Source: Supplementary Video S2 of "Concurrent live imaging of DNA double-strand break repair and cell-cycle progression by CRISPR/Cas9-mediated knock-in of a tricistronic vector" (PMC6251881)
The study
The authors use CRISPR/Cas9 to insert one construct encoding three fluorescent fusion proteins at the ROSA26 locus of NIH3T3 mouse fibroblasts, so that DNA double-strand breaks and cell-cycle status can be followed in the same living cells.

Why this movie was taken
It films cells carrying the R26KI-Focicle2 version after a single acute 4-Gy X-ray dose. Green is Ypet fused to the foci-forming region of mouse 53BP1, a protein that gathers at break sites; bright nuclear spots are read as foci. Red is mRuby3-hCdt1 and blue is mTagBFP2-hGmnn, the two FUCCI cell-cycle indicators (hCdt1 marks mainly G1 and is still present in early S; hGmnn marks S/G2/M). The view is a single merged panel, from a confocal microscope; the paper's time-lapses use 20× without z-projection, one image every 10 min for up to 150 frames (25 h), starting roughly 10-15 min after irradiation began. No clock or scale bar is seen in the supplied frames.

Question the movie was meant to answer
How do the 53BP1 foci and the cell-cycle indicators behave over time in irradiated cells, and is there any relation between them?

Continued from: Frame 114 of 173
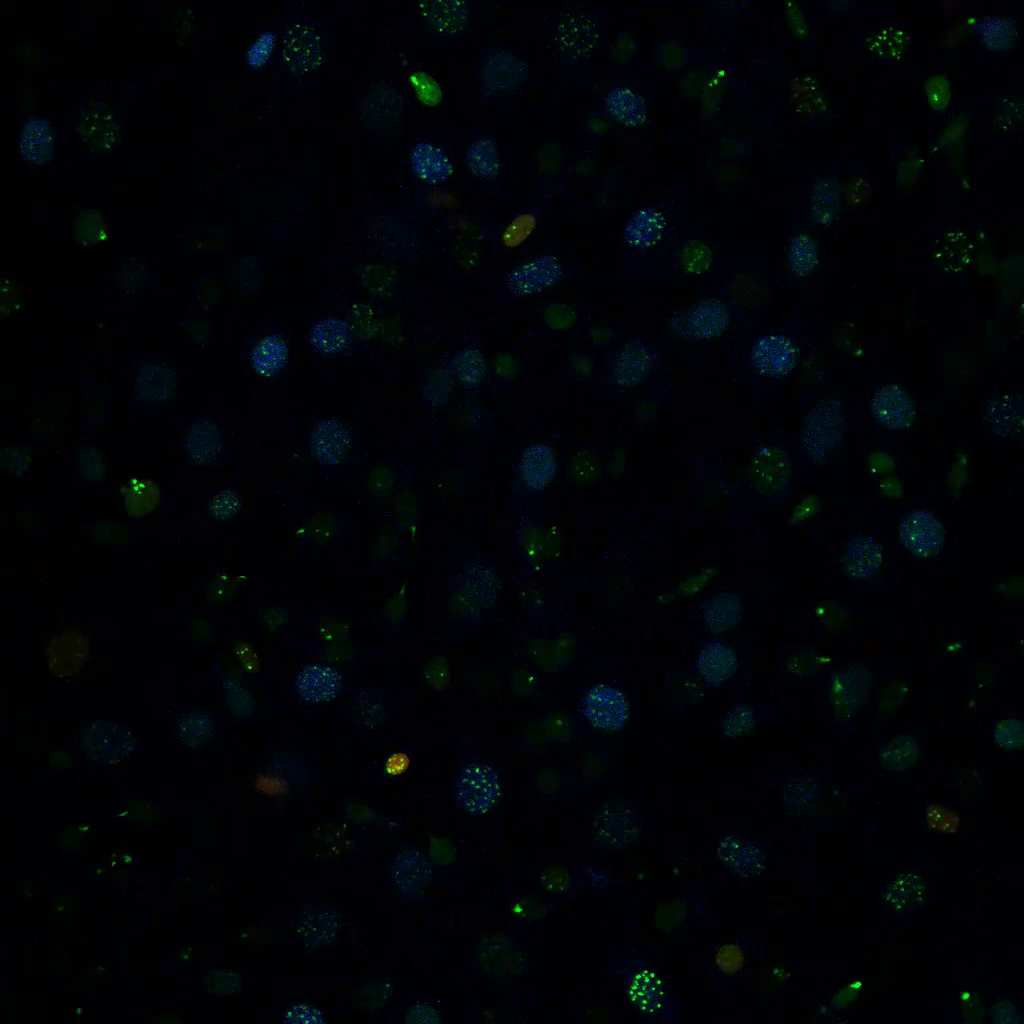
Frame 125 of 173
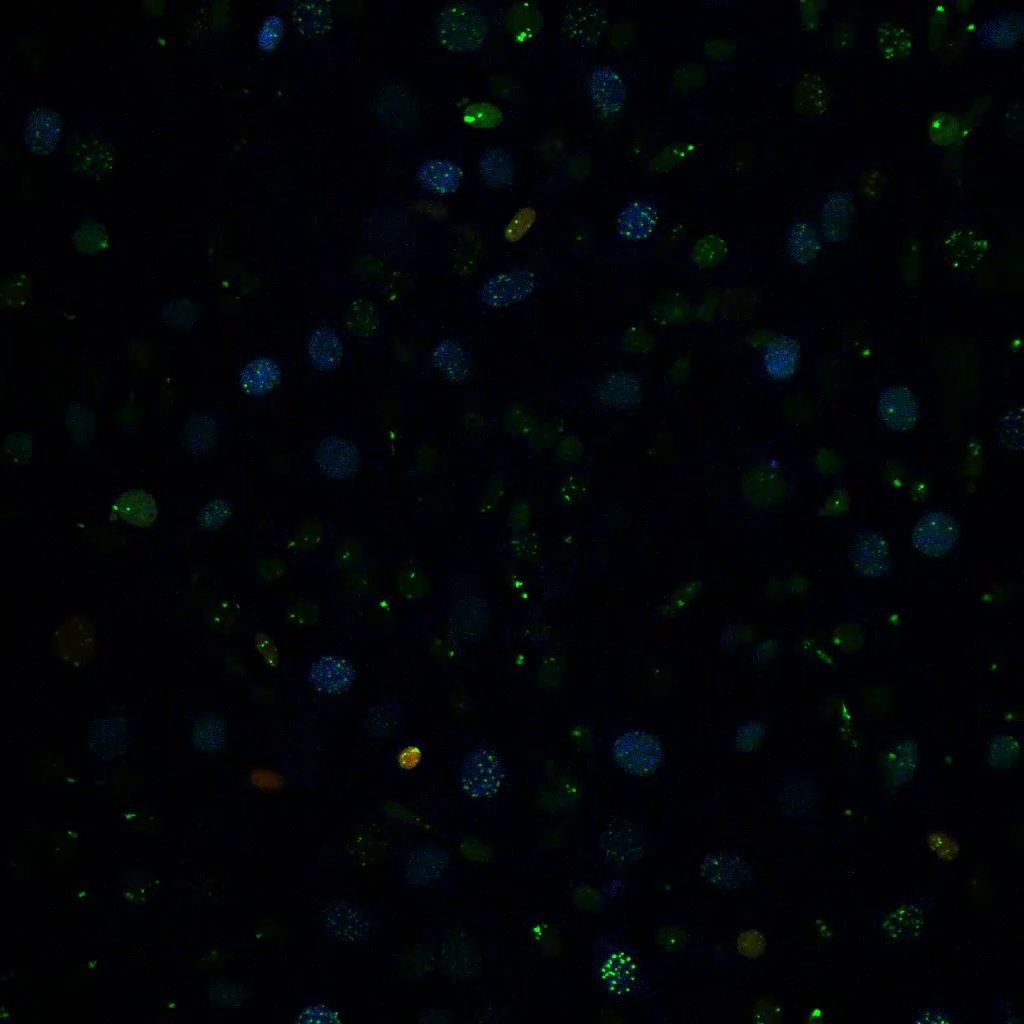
The G2 backlog keeps emptying at about 17.5 h, leaving a growing population of hGmnn-poor daughters marked by 53BP1. The smooth hGmnn-rich cell at centre elongates and disperses, then yields two small nuclei roughly 50 min after dispersal begins. Another hGmnn-rich nucleus, above and right of it, disappears among small hGmnn-poor nuclei, a probable division.

The sisters with facing tails move well apart, and their tails contract to compact 53BP1-bright spots. A bridge that broke or was released would do this, probably leaving damaged ends that 53BP1 keeps marking. Many daughters carry only a few such spots, unlike the many foci soon after irradiation, so this is probably division-associated damage.

The left-edge daughters are moving on. In the lower one hCdt1 peaks and begins to fall while hGmnn rises, the G1-to-S switch, and in both the bright spots weaken, as G1 53BP1 bodies would once replication begins.

At lower centre, the large hGmnn-rich nucleus gradually loses its stronger foci into a diffuse pool but has not divided; focus could contribute. The two coarsest-focus cells below it still hold foci and hGmnn, consistent with a checkpoint sustained by persistent breaks.

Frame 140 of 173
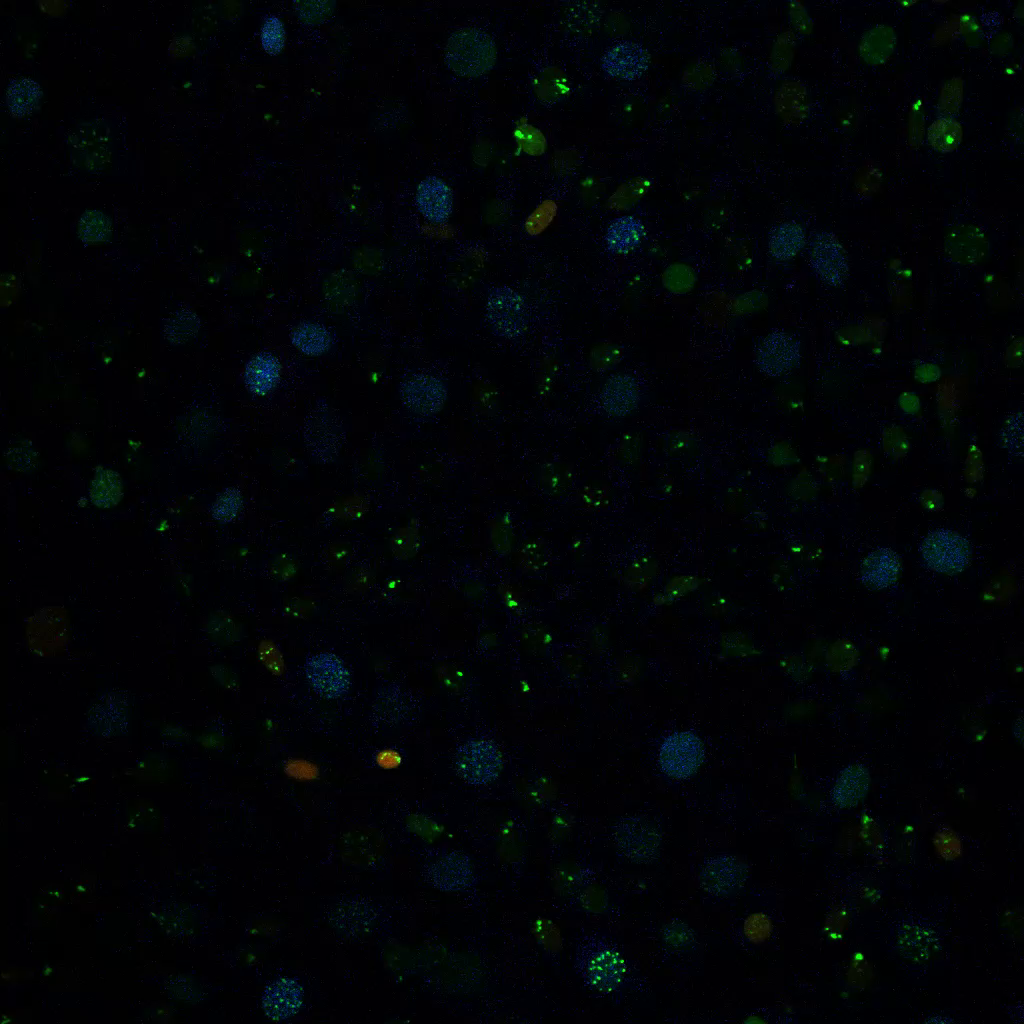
The damaged population is still leaving G2 at about 19.5 h, and its repaired cells go first. A hGmnn-bearing nucleus near the right edge, with diffuse 53BP1 and only a focus or two, disperses and within about 40 min leaves two small, smooth, hGmnn-poor daughters. A second, right of centre, loses its fine foci and rounds up before dispersing, with its outcome still open.

A large nucleus near it with diffuse 53BP1 but hardly any hGmnn also spreads out and leaves a probable pair, again showing that low hGmnn does not always mean G1.

At left, the two left-edge daughters go on gaining hGmnn, while hCdt1 falls in the lower one and their edge spots fade to fine speckle. They are therefore in S or G2 of a second cycle despite division-associated damage, which has been repaired, replicated through or shed; small 53BP1-marked fragments lie beside the lower one.

The large lower-centre nucleus is nearly smooth but still undivided, so loss of visible foci does not immediately trigger mitosis. The coarse-focus nucleus beside it begins to lose focus contrast, while the one near the bottom edge keeps its foci. Near the top, a hGmnn-poor nucleus extends 53BP1-rich protrusions, probably deformed or broken-off chromatin.

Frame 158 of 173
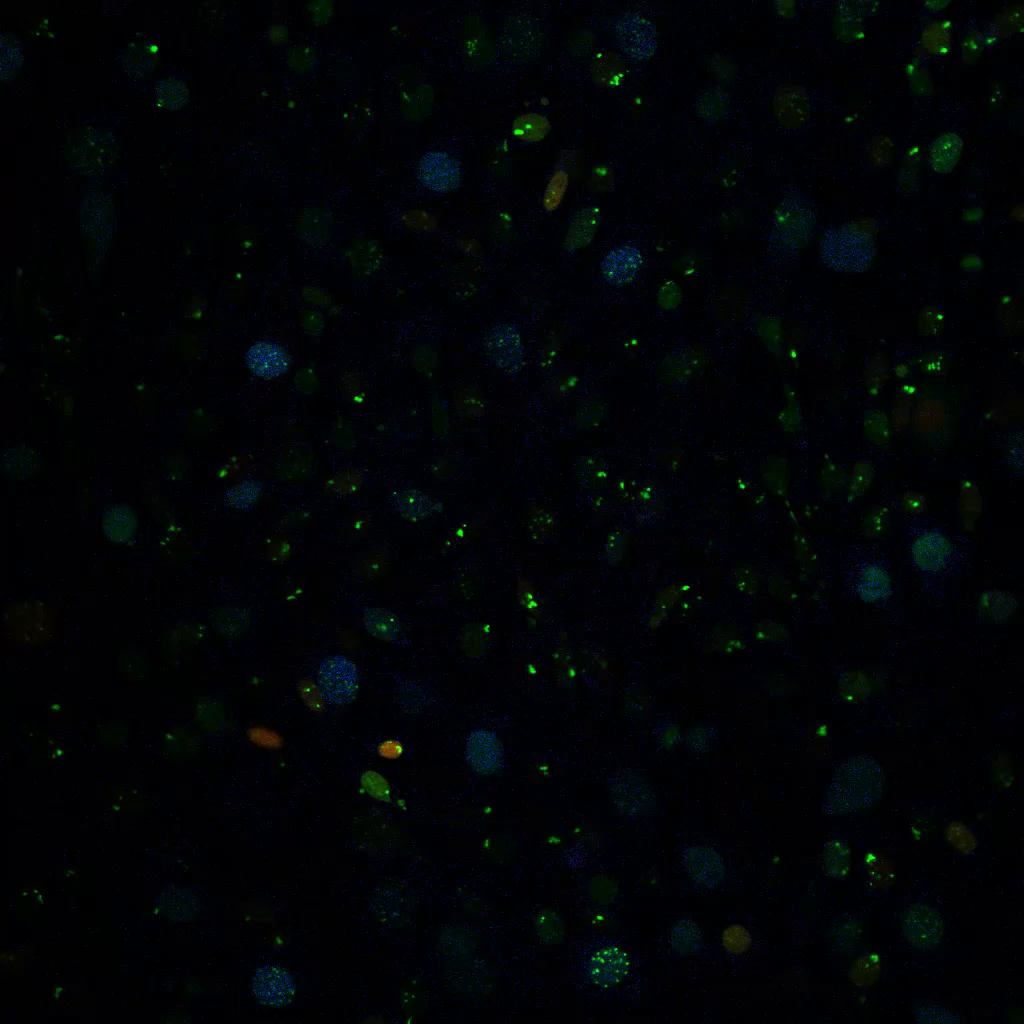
The damage bridges inferred earlier are now visible as they stretch, about 22 h after irradiation. Right of centre, two dim, hGmnn-poor nuclei move apart trailing a thin, beaded 53BP1 strand, and a pair just above them, probably from the rounded cell whose fate was open, also shows a linking thread with a bright spot. Probably these are fused or entangled chromosomes drawn out between sisters.

Checkpoint recovery continues. The smooth lower-centre nucleus finally disperses and leaves a probable hGmnn-poor pair, roughly 2.5-3 h after its stronger foci cleared. Its coarse-focus neighbour now turns smooth too, still hGmnn-rich and undivided. The hGmnn-rich cell to the right fills a spindle-shaped body, its outcome open. A 53BP1-rich nucleus with little hGmnn above centre divides. The coarsest-focus cell at the bottom stays undivided.

Some marked cells are cycling again. The upper left-edge daughter, once bright-spotted but now smooth and hGmnn-positive, abruptly disperses in the last frame, apparently entering a second mitosis about 12 h after its birth. Another cell with edge spots beside the elongated hCdt1-positive cell enlarges and gradually gains hGmnn, suggesting S-phase entry with unresolved damage.

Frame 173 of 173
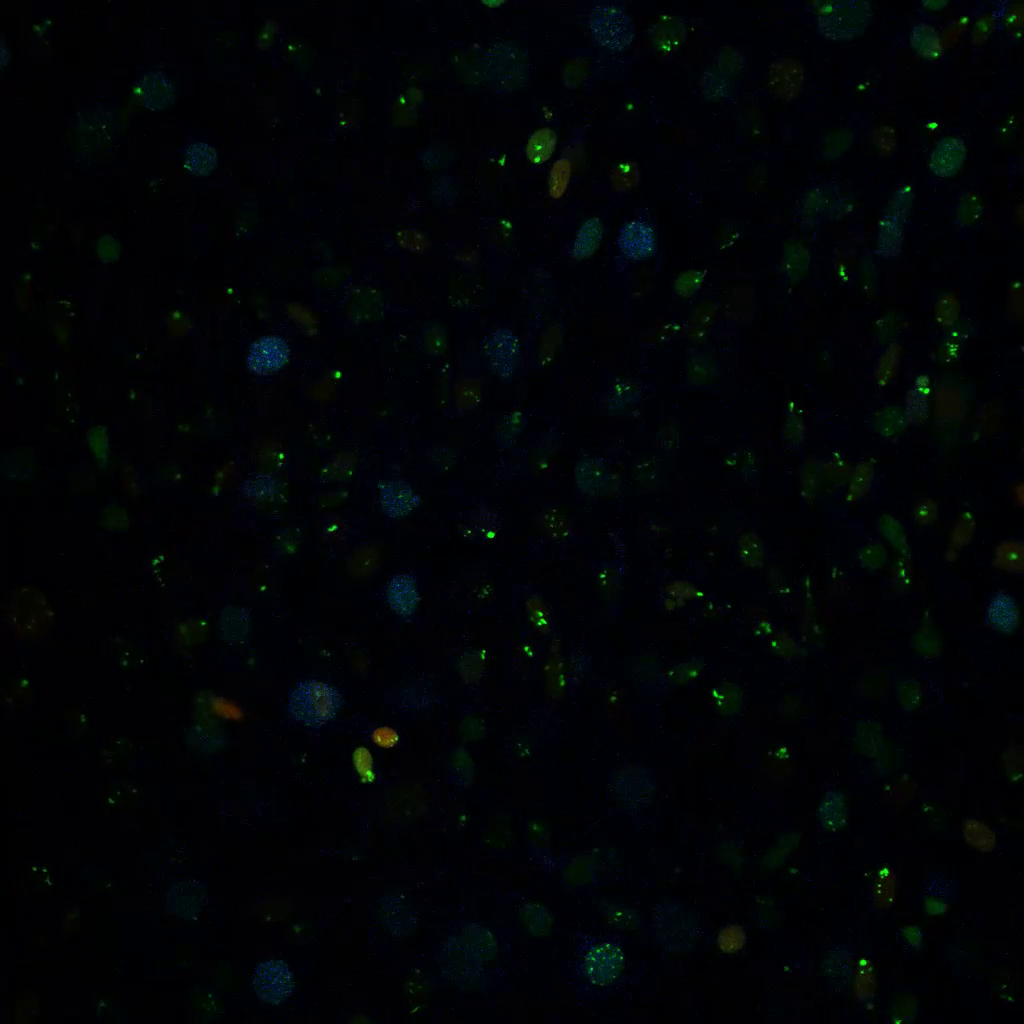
By the last frame, about 24 h after irradiation at the stated interval, most of the G2 backlog has divided; hGmnn-bright nuclei have fallen to about a third of their peak. The two smooth hGmnn-rich cells near the right edge disperse almost together, and within an hour small hGmnn-poor nuclei occupy the area, one with a tapered tail. The lower-centre nucleus that held coarse foci through most of the film also divides, having turned smooth only 1.5-2 h earlier. The spindle-shaped cell at lower right yields a probable pair, as do two nuclei at upper right.

Both left-edge daughters go through mitosis, 12.5-13 h after their own birth. The lower yields a clear hGmnn-poor pair and the upper at least one nucleus, all without large 53BP1 spots, so inherited marks did not block a second cycle.

The link between the upper bridged pair is lost, and a bright 53BP1 spot stays with each side, as expected if a chromatin bridge breaks. A remnant of the lower beaded strand persists.

A spotted nucleus left of centre gains hGmnn, suggesting renewed S phase.

The coarsest-focus cell at the bottom remains hGmnn-positive and undivided. Heavy focus load accompanies delay, while diffuse 53BP1 precedes division without guaranteeing intact chromosomes. This is correlation, not proof that foci set the timing.

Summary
Breaks recruit 53BP1 through chromatin marks, checkpoints delay the cycle, and timed destruction of hCdt1 and hGmnn reports phase. About every sixth frame repeats the one before, so the 173 frames hold 145 distinct images, or 24 h at 10 min each. One cell, probably already committed to mitosis, divided in the first hour. By about 1 h, most nuclei carried many 53BP1 foci. Over the next 2-7 h, foci became fewer and coarser in many low-hGmnn cells and stayed finer in hGmnn-positive ones. hGmnn-bright nuclei rose from about 20 to about 80 by 10-12 h while the total stayed near 150, consistent with S-phase entry and a G2 block. Division resumed at about 9-10 h with smooth nuclei that dispersed into the cell body and gave hGmnn-poor daughters, and became a wave from 12.5 to 17.5 h. Daughters often gained a few bright 53BP1 spots, facing tails or connecting threads. By 24 h most of the delayed cells had divided, two early daughters had completed a second cycle, and one coarse-focus cell at the bottom remained hGmnn-positive and undivided.

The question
Partly. Foci and cell-cycle state are related. Early foci stand out more in low-hGmnn nuclei than in hGmnn-positive ones (frames 5-46); the difference disappears by frames 60-74. Cells holding hGmnn with many foci stay undivided, while those whose 53BP1 turns diffuse tend to divide and lose hGmnn (frames 66-168), including one that kept coarse foci until about frame 131. This fits other work in which the G2 checkpoint is released once breaks fall below about 10-20 rather than to zero (PMC3171706). Daughters then carry new, bright 53BP1 spots at low hGmnn (frames 72-173), and in two followed cells these fade as hGmnn rises (frames 114-156). The relation is loose: low-hGmnn cells clear foci unevenly, and some dividing cells showed little hGmnn (frames 81-86, 95-99, 134-138, 144-149). hCdt1 is weak in most cells, so G1 is poorly resolved. A single plane, crowding and no unirradiated cells in this view prevent focus counts or claims of cause.

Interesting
First, sister nuclei develop facing 53BP1 tails, and threads later stretch or disappear (frames 104-173). Chromosome bridges from misjoined or under-replicated DNA could explain this. I am fairly confident of the pattern, less of the cause. Test with z-stacks, a DNA dye and lamin, PICH for ultrafine bridges, and ligase IV or DNA-PK inhibition.

Second, two lower-centre nuclei looked nearly smooth for about 1.5-3 h before dividing (frames 126-150 and 150-161). Checkpoint signalling may outlast visible foci, or focus may hide some. Confidence is moderate, resting on two cells. Test with a Cdk1 or Plk1 activity reporter, z-stacks, and timed Wee1, Chk1 or ATM inhibition.

Third, daughters differ in fate. The two left-edge daughters carried large 53BP1 spots, lost them as hGmnn rose, and divided again 12.5-13 h after birth. By contrast, the compact hCdt1-bright cell and the large hCdt1-positive one at left keep hCdt1 throughout without dividing, and an elongated cell near the compact one gains hCdt1 more than twofold between about 10 and 22 h. The latter could be G1 arrest or early senescence, possibly predating irradiation. I am confident of the patterns, not their meaning. Test with unirradiated controls, longer tracking, p21, EdU, senescence-associated β-galactosidase and DNA content.

